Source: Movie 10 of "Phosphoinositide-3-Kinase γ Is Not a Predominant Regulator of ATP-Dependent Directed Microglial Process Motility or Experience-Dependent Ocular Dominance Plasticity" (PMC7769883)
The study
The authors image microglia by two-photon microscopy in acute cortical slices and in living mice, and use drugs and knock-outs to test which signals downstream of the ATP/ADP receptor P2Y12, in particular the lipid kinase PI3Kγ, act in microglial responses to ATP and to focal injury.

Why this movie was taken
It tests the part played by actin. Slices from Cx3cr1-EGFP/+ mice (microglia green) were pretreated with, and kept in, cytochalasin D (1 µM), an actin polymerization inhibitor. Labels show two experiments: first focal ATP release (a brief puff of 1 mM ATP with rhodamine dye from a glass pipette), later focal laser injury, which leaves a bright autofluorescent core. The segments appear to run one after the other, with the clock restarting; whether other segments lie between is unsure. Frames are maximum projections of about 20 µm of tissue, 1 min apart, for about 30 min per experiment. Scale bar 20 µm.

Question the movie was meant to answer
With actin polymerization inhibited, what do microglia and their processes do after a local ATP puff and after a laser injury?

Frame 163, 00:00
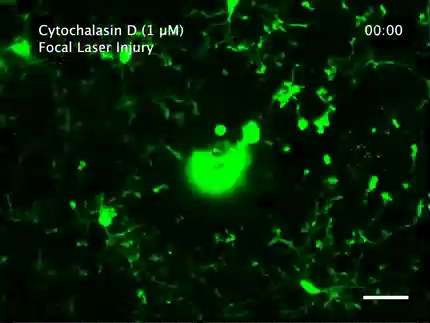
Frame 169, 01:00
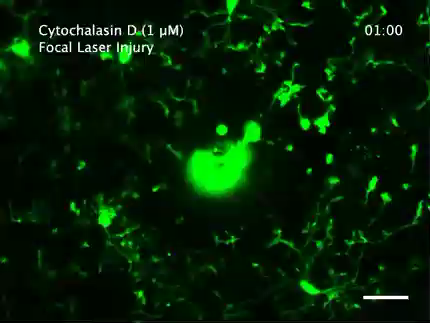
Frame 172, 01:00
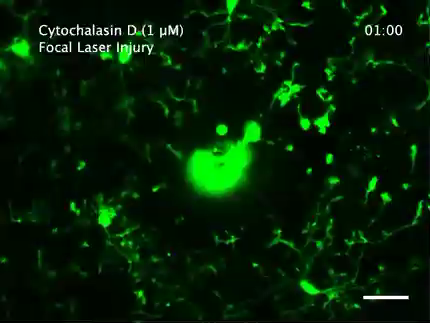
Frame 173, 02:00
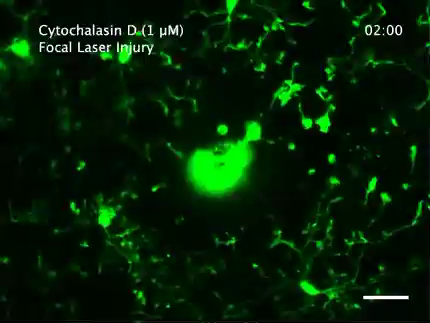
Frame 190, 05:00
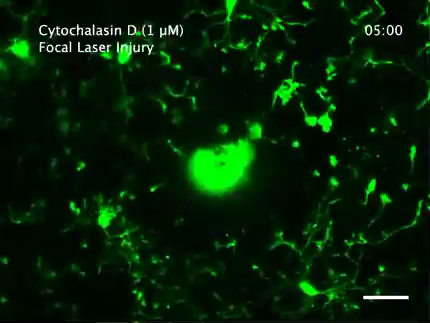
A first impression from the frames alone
Nearest ramified cell seems to shift its cytoplasm toward the lesion without extending. Seen: at 00:00-02:00 the lesion-facing side ends in a faint thin filament, while a stout process with a bent tip points away. By about 13:00-17:00 the lesion-facing filament has become a thick arm with roughly the same reach. The away-facing process shortens and thins, and is only a faint needle by about 22:00-31:00. The notes treated this cell's reshaping as undirected. Inference: the cell may still sense the injury and polarise its volume toward it while cytochalasin D blocks tip advance, which would separate sensing and polarity from protrusion. This is one cell, and the tissue push, a tilt or a focus change could mimic it.

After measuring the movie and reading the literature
Wound-side arm brightens; sensing unproven in four cells
With actin assembly inhibited, one microglial cell near a laser wound brightens its wound-facing arm while a stub on its far side thins, but the two changes are out of step, the arm also gets longer, and a weak wound-side lean over four cells in one slice cannot show that the cells sensed the wound.

What cannot be shown comes first. The movie has no uninjured cytochalasin slice, no second cytochalasin injury movie, no raw depth data and no reporter of sensing, and the cell body is clipped to white. So neither sensing nor a movement of cytoplasm can be tested.

What is seen, in the one cell named: its wound-facing arm brightens about six-fold over 30 min once drift is removed, and a far-side stub thins from 1136 to 436 in nine minutes. Two parts of the description fail. The stub stops thinning by 6-9 min, while the arm gains for about twenty minutes more, so this is no matched transfer. And the arm does not keep its reach: it lengthens from 5-7.5 to 11-12.5 µm at three thresholds, though a faint filament becoming visible may explain part. The stub's loss falls largely while the tissue is still moving, a stage the authors call deformation artefact.

Is the change aimed at the wound? The evidence is split. Against aim: a third arm 72 degrees off also brightens 3.3-fold; the neighbour's sideways arm is at the 99th percentile of the field and this arm at the 77th; flow toward the wound is at its null (-0.013, SD 0.081), while two of three control injuries are clearly detected. For aim: a rotation test over four cells, run as a check on my reading, gave a wound-side lean (p=0.03 and 0.022 at two baselines), carried by two of the four cells. Gains were also larger 31-49 µm from the core than farther out. The p values are not corrected for the nine segments scored, and the P2Y12-lacking slice had mean cosine 0.52 as well (n=4, p about 0.07). I therefore lower my earlier confidence in undirected remodelling to about one half, and give residual directed remodelling about three in ten. The remainder is passive tissue change (15%) and sensing without advance (5%).

The paper reports slice averages. For injury, three slices per group, its own drop in directional velocity was p=0.053, stated as not significant, though convergence fell (p=0.039). An incomplete block is thus not excluded by the paper either (inference). Its Extended Data figure could not be opened. The nearest work I opened, PMC12993954, finds both surveillance and chemotaxis depend on actin in slices. Nothing I read describes wound-side thickening under cytochalasin, but what remains new here is a hint from two of four cells, not a result.

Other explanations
A. Residual lesion-directed remodelling, including growth, under an incomplete block (about 30%). For: rotation p 0.03/0.022 and P1 reach +5 to 6 µm; a thin lesion-side process appears late on the left cell. Against: flow at null; 2 of 4 cells, one slice; similar mean cosine in P2Y12 KO; nearest left fragment changes at 168 degrees.
B. Passive cause alone: recovery after deformation, tilt or focus (about 15%). For: early outward flow (-0.65, -0.25); upper and upper-right bearing sectors have median change -0.39 and +0.05 against +0.6 to +1.2 in most others, which would favour loss on P2's side. Against: P1 rises after drift stops. Raw z-stacks needed.
C. Sensing separated from protrusion, volume moved toward the lesion with no advance (about 5%). For: one side rises, the other falls. Against: out of step by about 20 min, reach not constant, side process thickens too.

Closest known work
Nearest: PMC12993954 (opened in passages): microglia in slices, laser lesion; surveillance and chemotaxis described as critically dependent on actin from cytochalasin D (10 µM), while Arp2/3 inhibition spares chemotaxis. Same preparation type; higher dose, hippocampus, no per-process thickening in the passages read. 
PMC7769883 (source): same movie, slice averages only. 
PMC9674339 (opened in passages): zebrafish microglia have actin filopodia and thicker microtubule-containing branches; a possible non-actin support, not tested here. 
PMC3199247 (opened in passages): Dictyostelium PTEN crescents continue in latrunculin; other cell and readout. 
PMC6916289 (opened in passages): P2Y13 and convergence; no actin-drug test in the passages read. 
Left as new: only an untested hint of weak lesion-side change in 2 of 4 cells of one slice.

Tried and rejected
Unregistered sectors: false early fall on the lesion side from drift. Volume bookkeeping: clipped soma. First per-cell scores (cytochalasin mean +1.02, n=4; wortmannin +1.02, n=7; P2Y12 KO -1.66 to +1.97) had overlapping rings and automatic somata; replaced by non-overlapping rings and a rotation null, which moved me away from 'undirected' as near-certain. Cytochalasin ATP flow was positive (0.193, null SD 0.062) though the paper reports the ATP response abolished; puff centre set by eye, so left open. The first filing scored novelty as 'not real'; changed, because the arm changes are real and only their direction and cause are open. Percentiles in a check use no local registration.

